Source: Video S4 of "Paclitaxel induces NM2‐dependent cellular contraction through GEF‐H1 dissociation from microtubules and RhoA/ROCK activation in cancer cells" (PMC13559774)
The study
The authors treat cultured cancer cells with drugs that act on microtubules, including the chemotherapeutic paclitaxel, and study how microtubules, the RhoA activator GEF-H1 and actomyosin contractility are connected.

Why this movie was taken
It is the tubacin condition of a live-imaging set that also includes vehicle (DMSO), vinblastine and paclitaxel. Tubacin (TUBA, 5 µM) inhibits the tubulin deacetylase HDAC6. Human U2OS osteosarcoma cells on fibronectin co-express mCherry-α-tubulin (magenta, microtubules) and GFP-GEF-H1 (green); overlap looks whitish. Single two-colour panel, TIRF microscopy (only about 100 nm next to the coverslip is lit), 63× objective. One image every 30 s, played at 24 frames/s; 194 frames. Drug is added at time 0, after some untreated imaging. The label "TUBA" is absent in the first frame and present in the last; it probably marks drug addition, but this is not stated. No clock or scale bar is visible in the two frames seen.

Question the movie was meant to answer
Does tubacin change where GEF-H1 is relative to microtubules, and if so, over what time?

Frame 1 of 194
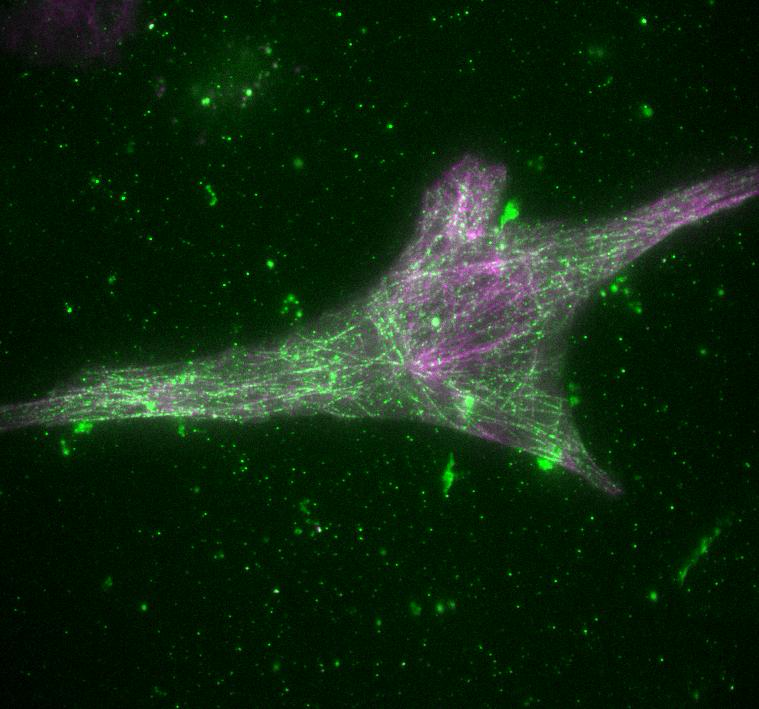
In this U2OS cell, microtubules serve both as tracks and as a store for GEF-H1, an exchange factor that switches on RhoA. From other work, GEF-H1 bound to the lattice is held inactive; once released, it loads RhoA with GTP, and ROCK then drives myosin II contraction. Tubacin will test whether this store depends on HDAC6, which removes acetyl groups from α-tubulin. Blocking HDAC6 should raise acetylation without dismantling microtubules, although acetylation itself is not reported here.

Before the drug, most of the visible GEF-H1 appears to be stored: it lies in beaded rows along mCherry-tubulin filaments, most clearly in the long arm and the short tapering tail. Loading is uneven. The tubulin-rich bundles fanning from a focus in the cell body, probably near the centrosome, and the end of the blunt lobe carry relatively little GEF-H1, perhaps because these microtubules differ in age or modification, or because the two proteins are expressed or lit unequally. A faint haze between filaments may include unbound GEF-H1. The drawn-out, multi-armed shape suggests a well-adhered cell that is not strongly contracted, but one frame cannot show tension. GFP-bright specks and clumps also cover the bare coverslip, so isolated spots beneath the cell need not be GEF-H1 on microtubules.

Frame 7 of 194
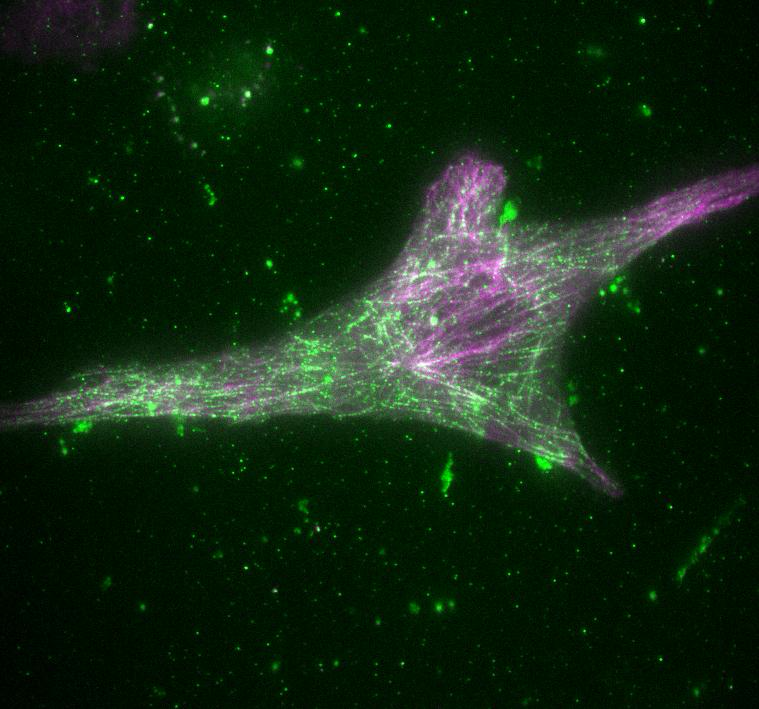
The cell is still in its untreated state, since no drug label has appeared, and over these three minutes it shows how much the store shifts without tubacin. GEF-H1 stays mostly in beaded rows on microtubules, but the rows keep changing place: by now tubulin- and GEF-H1-positive filaments run from the perinuclear focus toward the tapering tail, while in the long arm several distinct rows have broken into shorter, more scattered beads. Microtubule growth, shrinkage and sliding probably cause much of this, with GEF-H1 binding and unbinding on top; filaments moving in or out of the thin TIRF layer could look the same.

The opposite arm, leaving the field, has become richer in tubulin relative to GEF-H1, so uneven loading can shift before any drug acts. The cell keeps its outline and its arms stay extended, giving no sign of a contractile burst. A tubacin effect must therefore exceed this ongoing turnover.

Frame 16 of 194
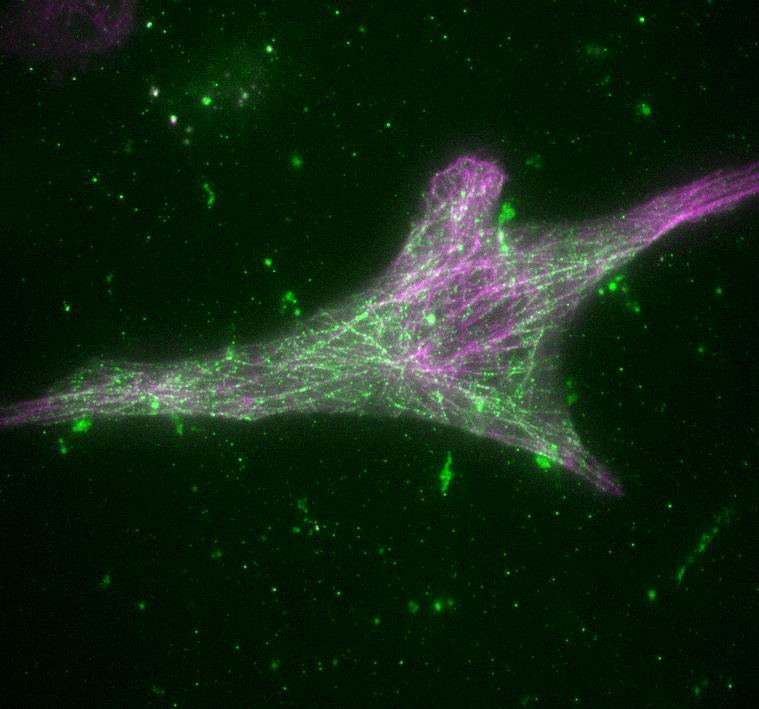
The cell is still untreated, with no drug label yet, and over about four and a half minutes it remodels its microtubule array without emptying the GEF-H1 store. In the blunt lobe, microtubules now bend along the rim in a loop of tubulin, which became clear in the last minute or so. They have probably grown to the edge and been deflected by it, since microtubules in other cells grow several micrometres per minute; sliding or entry into the TIRF layer could add to this. The rim filaments carry little GEF-H1, which fits the idea that loading lags on newly arrived polymer but does not prove it.

Around the perinuclear focus, the thick tubulin bundles have loosened, while GEF-H1-beaded filaments radiate toward the long arm and others line up toward the opposite arm. In the long arm, GEF-H1 beads look somewhat fainter, but bleaching or focus could explain that. The outline holds, so this remodelling brings no visible contraction.

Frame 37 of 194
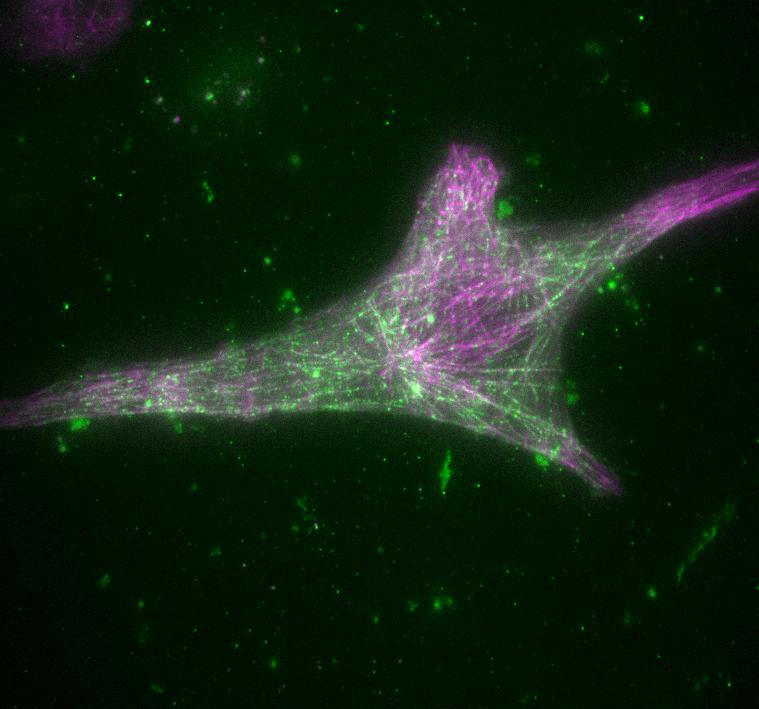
The cell is still untreated as far as the absent label shows. Over these ten and a half minutes it re-forms its microtubule array around the perinuclear focus while GEF-H1 stays on part of it. About midway, many filaments radiated from this focus as a clear aster, several beaded with GEF-H1. Now thin, tubulin-rich filaments reach from it to the concave edge between the tail and the opposite arm. This supports the focus being an organising centre, probably the centrosome.

In the blunt lobe, the looped rim microtubules have given way to filaments running lengthwise into a slightly longer, narrower tip with small spikes, suggesting modest local protrusion. They remain poor in GEF-H1, so slow loading of new polymer alone explains this less well.

The long arm, which started as one of the best-stocked regions, is losing its lead before any marked drug: its GEF-H1 signal relative to tubulin falls by about a sixth, against a few per cent in the lobe tip. Specks on the bare coverslip dim too, so bleaching contributes, but uniform bleaching would not single out one arm. GEF-H1 may be redistributing away from these microtubules, or the light may be uneven; either way, no general contraction accompanies it.

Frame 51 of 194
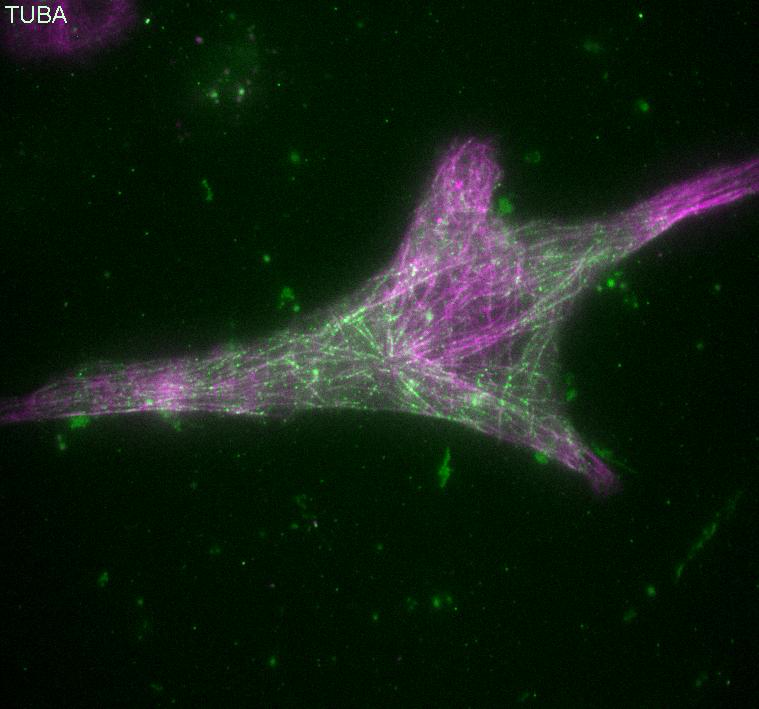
Tubacin has probably just reached the cell: the TUBA label appears only within the last minute of this seven-minute interval, so nearly all of the change belongs to the untreated state. Right after the label appears, both the microtubules and GEF-H1 rearrange between two successive images by as much as they normally do in about three minutes. Imaging was therefore probably paused while drug was added, and real drug times may run a few minutes longer than the frame count. HDAC6 may be inhibited quickly, but acetylation then has to build up on the lattice, so little effect is expected yet.

Before the label, the cell kept redistributing GEF-H1 among its microtubules. A row beside the opposite arm became strongly loaded about midway, then dimmed again, while rows from the perinuclear focus toward the long arm persisted. Such reversible loading suggests exchange on and off the lattice, though filament movement in depth could contribute. By now, long GEF-H1-positive filaments also sweep across the base of the blunt lobe.

With the label, GEF-H1 remains filament-bound and the aster is intact, so there is no immediate wholesale release. The tail tip looks blunter but has kept its reach over the coverslip, as have the arms, so the cell shows no contraction on drug addition.

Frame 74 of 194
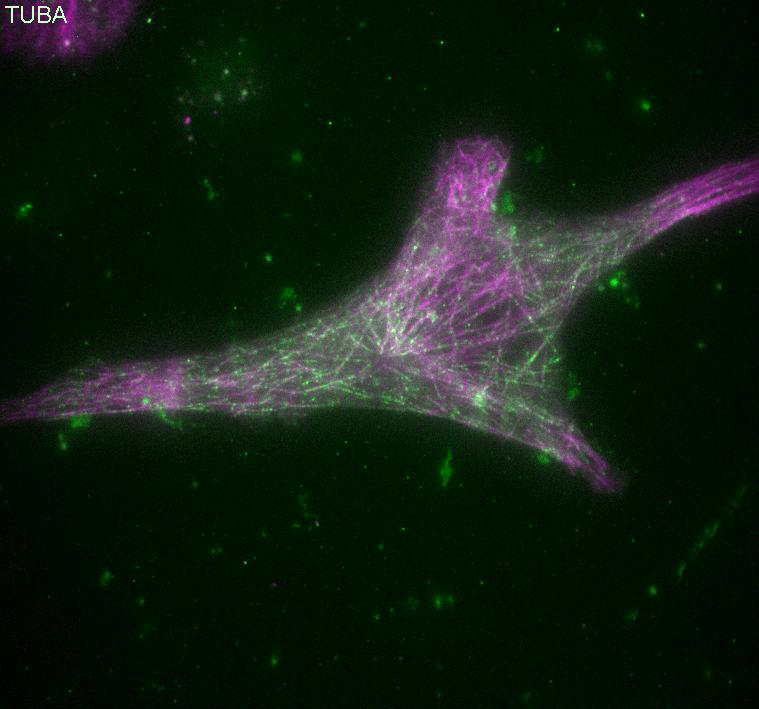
About eleven and a half minutes into tubacin, the cell still holds GEF-H1 on its microtubules and keeps remodelling the array much as it did before the drug. The tubulin-rich bundles linking the perinuclear focus to the opposite arm loosen within the first several minutes, and by now a bright fan of filaments carrying both proteins rises from the focus toward the blunt lobe. GEF-H1-rich filaments persist along the concave edge near the tail, so there is redistribution but no clear net release. The long arm continues its earlier shift toward tubulin-rich, GEF-H1-poorer filaments, without a jump after the label. Acetylated microtubules in untreated U2OS cells carry little GEF-H1, yet two hours of tubacin acetylated all microtubules without reducing GEF-H1 binding (PMC13751295), so retention here is not surprising.

The lobe tip widens slightly and fills with curved, interlaced microtubules still poor in GEF-H1, probably bending as they meet the edge. At the lobe base a compact GEF-H1-rich patch brightens for several minutes and then weakens; a similar patch flared there before the drug, so it need not be a drug effect. The tail and arms keep their reach, giving no sign of strong RhoA-driven contraction.

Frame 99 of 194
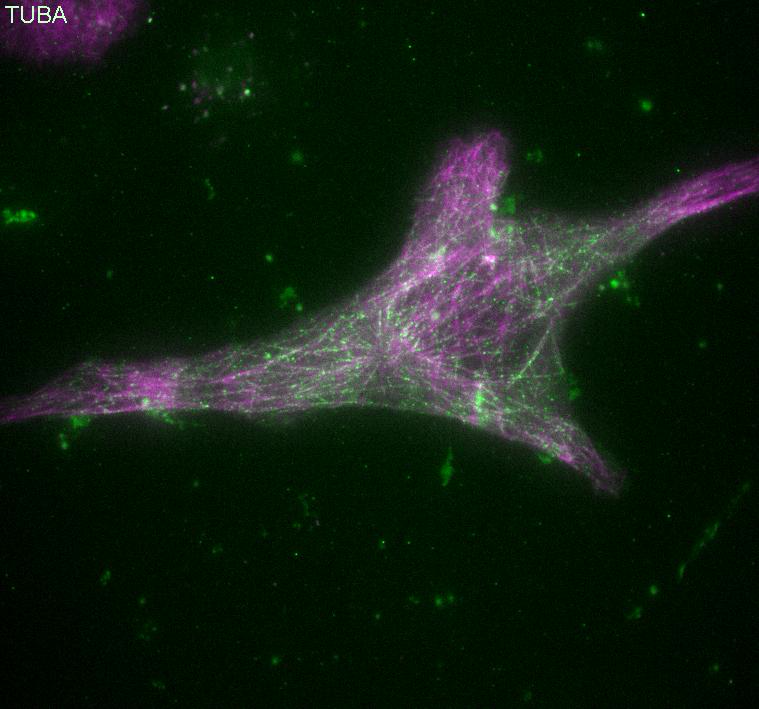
About 24 minutes into tubacin, the cell still keeps GEF-H1 on part of its microtubule array, so any release is neither rapid nor wholesale. The perinuclear aster persists, and from about the middle of this interval its filaments running into the base of the long arm stand out as long GEF-H1 rows that are still distinct at the end. Farther out, the long arm stays dominated by tubulin, so the rows that persist are those nearest the focus. Along the concave edge near the tail, the crossing GEF-H1 filaments reduce to a few long ones, probably by microtubule turnover or movement out of the TIRF layer.

The blunt lobe lengthens slightly as its interlaced tip microtubules straighten along its axis, while its neck keeps its width, indicating mild protrusion rather than contraction. In the last few minutes, two unlike patches appear at its base: one rich in tubulin, with little GEF-H1 until the very end, and one rich in GEF-H1 at a place where such a patch had glowed earlier. These could be crowded filaments or vesicles near the membrane, so they are not evidence of release. The arms and tail remain extended.

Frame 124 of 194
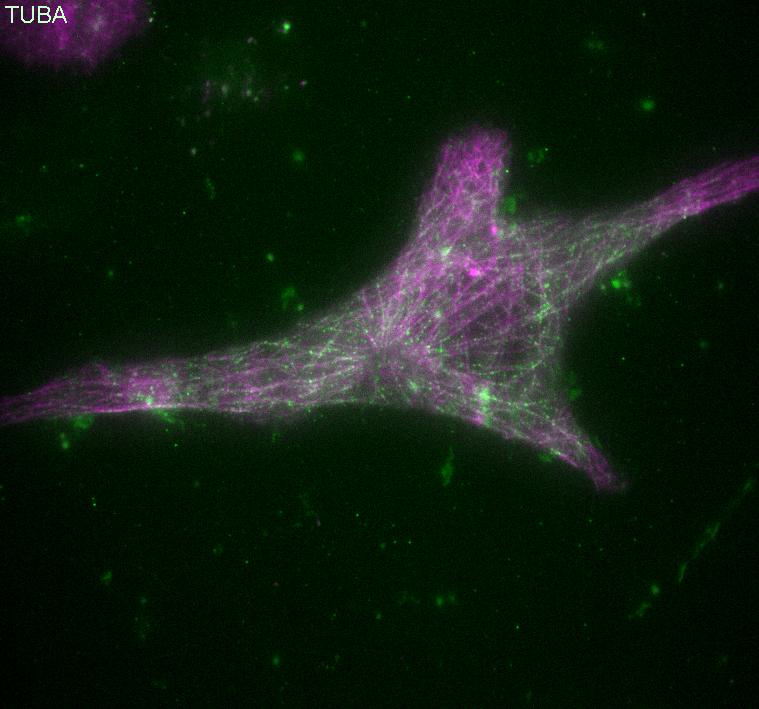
About 37 minutes into tubacin, the cell still stores GEF-H1 on microtubules, now well into the time when acetylation should have risen if HDAC6 is blocked. The perinuclear aster stays organised, and its filaments fan densely toward the blunt lobe and long arm. The few long GEF-H1 filaments that crossed near the concave edge give way over several minutes to finer, curved, beaded filaments running along that edge toward the tail, probably through microtubule turnover and sliding. In the long arm, GEF-H1 holds steady relative to tubulin through this interval, so its earlier decline pauses rather than accelerating as the drug acts for longer.

At the lobe base, the first tubulin-rich patch fades and a brighter one forms close by within about five minutes, then stays put with little GEF-H1, while the separate GEF-H1-rich patch persists. Late on, another tubulin-rich spot shows at the notch beside the lobe. Such compact, unequal patches are probably vesicles or aggregates; mCherry surviving in acidic lysosomes while GFP is quenched could explain the tubulin-rich ones. The lobe, arms and tail keep their extent, so no contraction is evident.

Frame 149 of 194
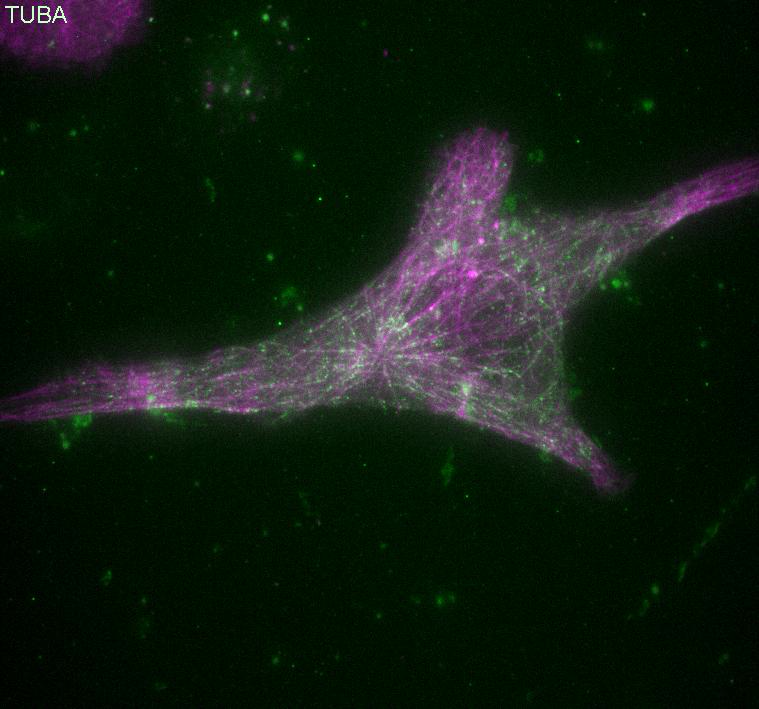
About 49 minutes into tubacin, the cell still has GEF-H1 on its aster, but fewer continuous GEF-H1 rows elsewhere. During the first four minutes or so, a bundle carrying both proteins sharpens from the perinuclear focus toward the blunt lobe, then loosens, while filaments from the focus into the long arm keep reorganising. By now a curled GEF-H1-rich cluster lies beside the focus, perhaps looped microtubules or membrane near the centrosome.

Toward the opposite arm and concave edge, GEF-H1 rows become fainter and more broken into spots while tubulin filaments remain. This could be the start of unloading, but bleaching and depth changes fit equally well, and similar thinning preceded the drug. The compact tubulin-rich spot at the lobe base persists throughout, favouring a vesicle or aggregate over crossing filaments, whereas the GEF-H1-rich patch at the tail base brightens, then fades. The lobe, arms and tail keep their extent, so even partial release would not have produced visible contraction.

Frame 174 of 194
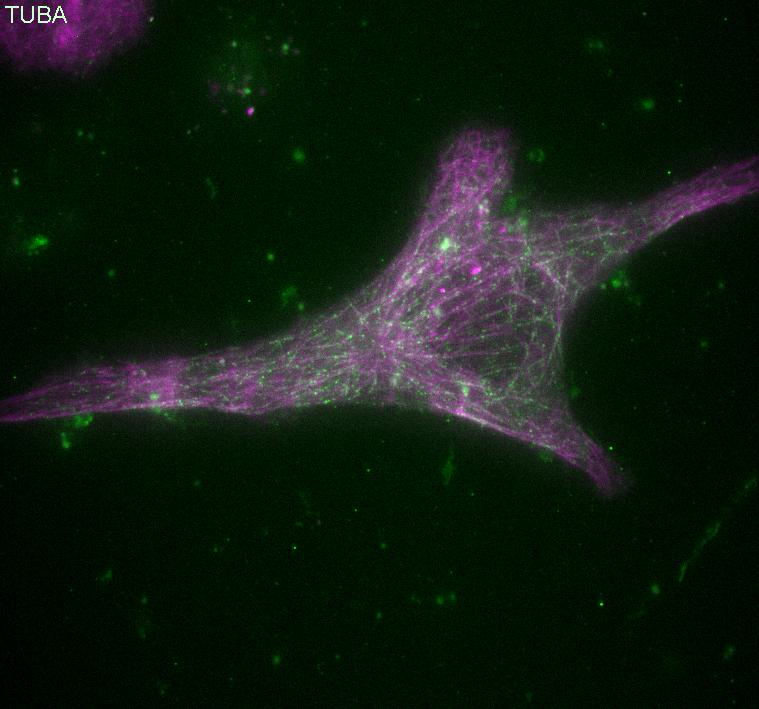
About an hour into tubacin, the cell still has GEF-H1 on long microtubules in the region where rows had been breaking up, which argues against wholesale emptying there. Over roughly the last four minutes, long curved filaments carrying both proteins sweep across the area toward the opposite arm and concave edge and bend along that edge. GEF-H1 relative to tubulin does not rise with them, however, and is slightly lower than at the start of the interval. The return of continuous rows is therefore better read as microtubules growing, sliding or moving into the TIRF layer with GEF-H1 still on them than as net reloading, while bleaching may account for the slow decline.

The aster is sharp through about midway, then its focus becomes less distinct as filaments cross it, perhaps because the centrosome shifts slightly out of the TIRF layer. The curled GEF-H1 cluster beside it disperses within a few minutes, so it was transient. At the lobe base, the GEF-H1-rich patch condenses into a bright spot and persists, separate from the tubulin-rich one, favouring a vesicle or aggregate. The arms, lobe and tail keep their extent, with no visible contraction.

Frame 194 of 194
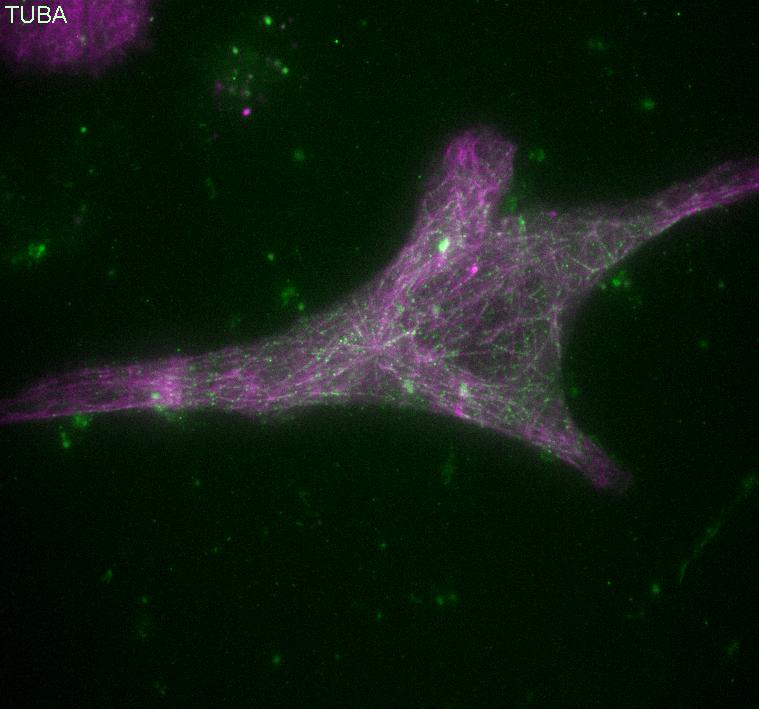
About 72 minutes into tubacin, the cell still holds GEF-H1 on microtubules and is still remodelling the array. The aster focus sharpens again within the first few minutes, fitting a centrosome that had shifted in depth or been hidden by crossing filaments. By the end, a short, strongly GEF-H1-loaded filament or bundle lies at this focus. The curved filaments along the concave edge thin out, while straighter, crossing ones carrying both proteins remain near the opposite arm. In the long arm, GEF-H1 is now sparse on well-filled microtubules and matches them less closely than elsewhere. This arm has lost more GEF-H1 than the lobe since before the drug, so uniform bleaching cannot explain it alone; redistribution or uneven bleaching could.

At the lobe base, the GEF-H1-rich and tubulin-rich patches both persist. A tubulin-rich spot returns to the notch beside the lobe for about three minutes and goes again, as such spots have done there before, which fits a moving vesicle. A GEF-H1-rich clump under the lower cell edge flares twice, briefly.

The cell keeps its arms, lobe and tail extended. In this cell, tubacin therefore causes no sustained, wholesale GEF-H1 release and no visible contraction. Small or partial release remains possible, and HDAC6 inhibition itself was not measured here.

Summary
Microtubules hold GEF-H1 in a reserve that other work describes as inactive; release lets it activate RhoA and, through ROCK, myosin II. In this U2OS cell, GEF-H1 starts in beaded rows on microtubules. During roughly 25 untreated minutes, the cell rebuilds its perinuclear aster and gains and loses loaded rows, while the long arm loses more GEF-H1 relative to tubulin than the lobe does. Dimming coverslip specks implicate bleaching in part of that loss.

After the drug label appears at frame 50, probably followed by a pause of a few minutes in imaging, the aster persists and loaded filaments remain at about 11, 24 and 37 minutes. Rows toward the opposite arm break up near 49 minutes. By about one hour, long filaments carrying both proteins are visible there again, although GEF-H1 per tubulin has not risen, so rearrangement of loaded microtubules explains this better than reloading. At about 72 minutes, filaments still carry GEF-H1, more sparsely and least in the long arm. The blunt lobe lengthens from before the drug until about 37 minutes into it, then holds, and the arms and tail stay extended, with cell area up slightly, so the cell shows no visible contraction.

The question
The movie answers it partly. Tubacin causes no rapid, wholesale or sustained relocation of GEF-H1 off microtubules within about 72 minutes: across the whole cell, GEF-H1 follows tubulin filaments as closely at the end as at the label. In the paclitaxel movie of the set this match weakens, GEF-H1 gathers in bright surges and the cell's basal area shrinks by about a fifth; under vinblastine the filaments are lost and GEF-H1 forms similar patches. The vehicle cell keeps its rows. Two hours of tubacin likewise left GEF-H1 bound in fixed U2OS cells (PMC13751295). The lower final GEF-H1 signal cannot be assigned to the drug, because it was falling before the label. Slow partial release remains possible, especially in the long arm, because bleaching and depth changes could mimic or hide it, and TIRF reports only the basal layer. One cell, with HDAC6 inhibition and acetylation unmeasured, cannot show that deacetylation is irrelevant. Several tubacin and DMSO cells with bleaching-corrected GEF-H1/tubulin ratios on filaments would settle it.

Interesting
1. GEF-H1 becomes more evenly spread between regions. Relative to tubulin, the long arm starts with about 1.9 times as much as the lobe tip, has 1.5 times as much at the label and 1.1 times at the end. Redistribution, stable acetylated microtubules that carry little GEF-H1 (PMC13751295) or uneven bleaching could cause this. The trend is clear, the cause is not. Swap the fluorophores, map the illumination, stain tubulin modifications, and measure recovery after photobleaching by region.

2. The aster focus shifts slowly toward the long arm, starting before tubacin, and the shift remains after stage drift is removed. The centrosome may be reorienting as pulling forces or cell polarity change. I am fairly sure of the shift but not that the focus is the centrosome. Track a centrin marker and the nucleus in three dimensions, with and without dynein inhibition.

3. Separate GEF-H1-rich and tubulin-rich patches form at the lobe base. The GEF-H1-rich one flares there before the drug and recurs; a fixed tubulin-rich one lasts from about half an hour into tubacin. They may be aggregates, or lysosomes where acidity quenches GFP but spares mCherry. Their presence is clear, their identity a guess. Label lysosomes, neutralise them with bafilomycin, and compare DMSO cells.

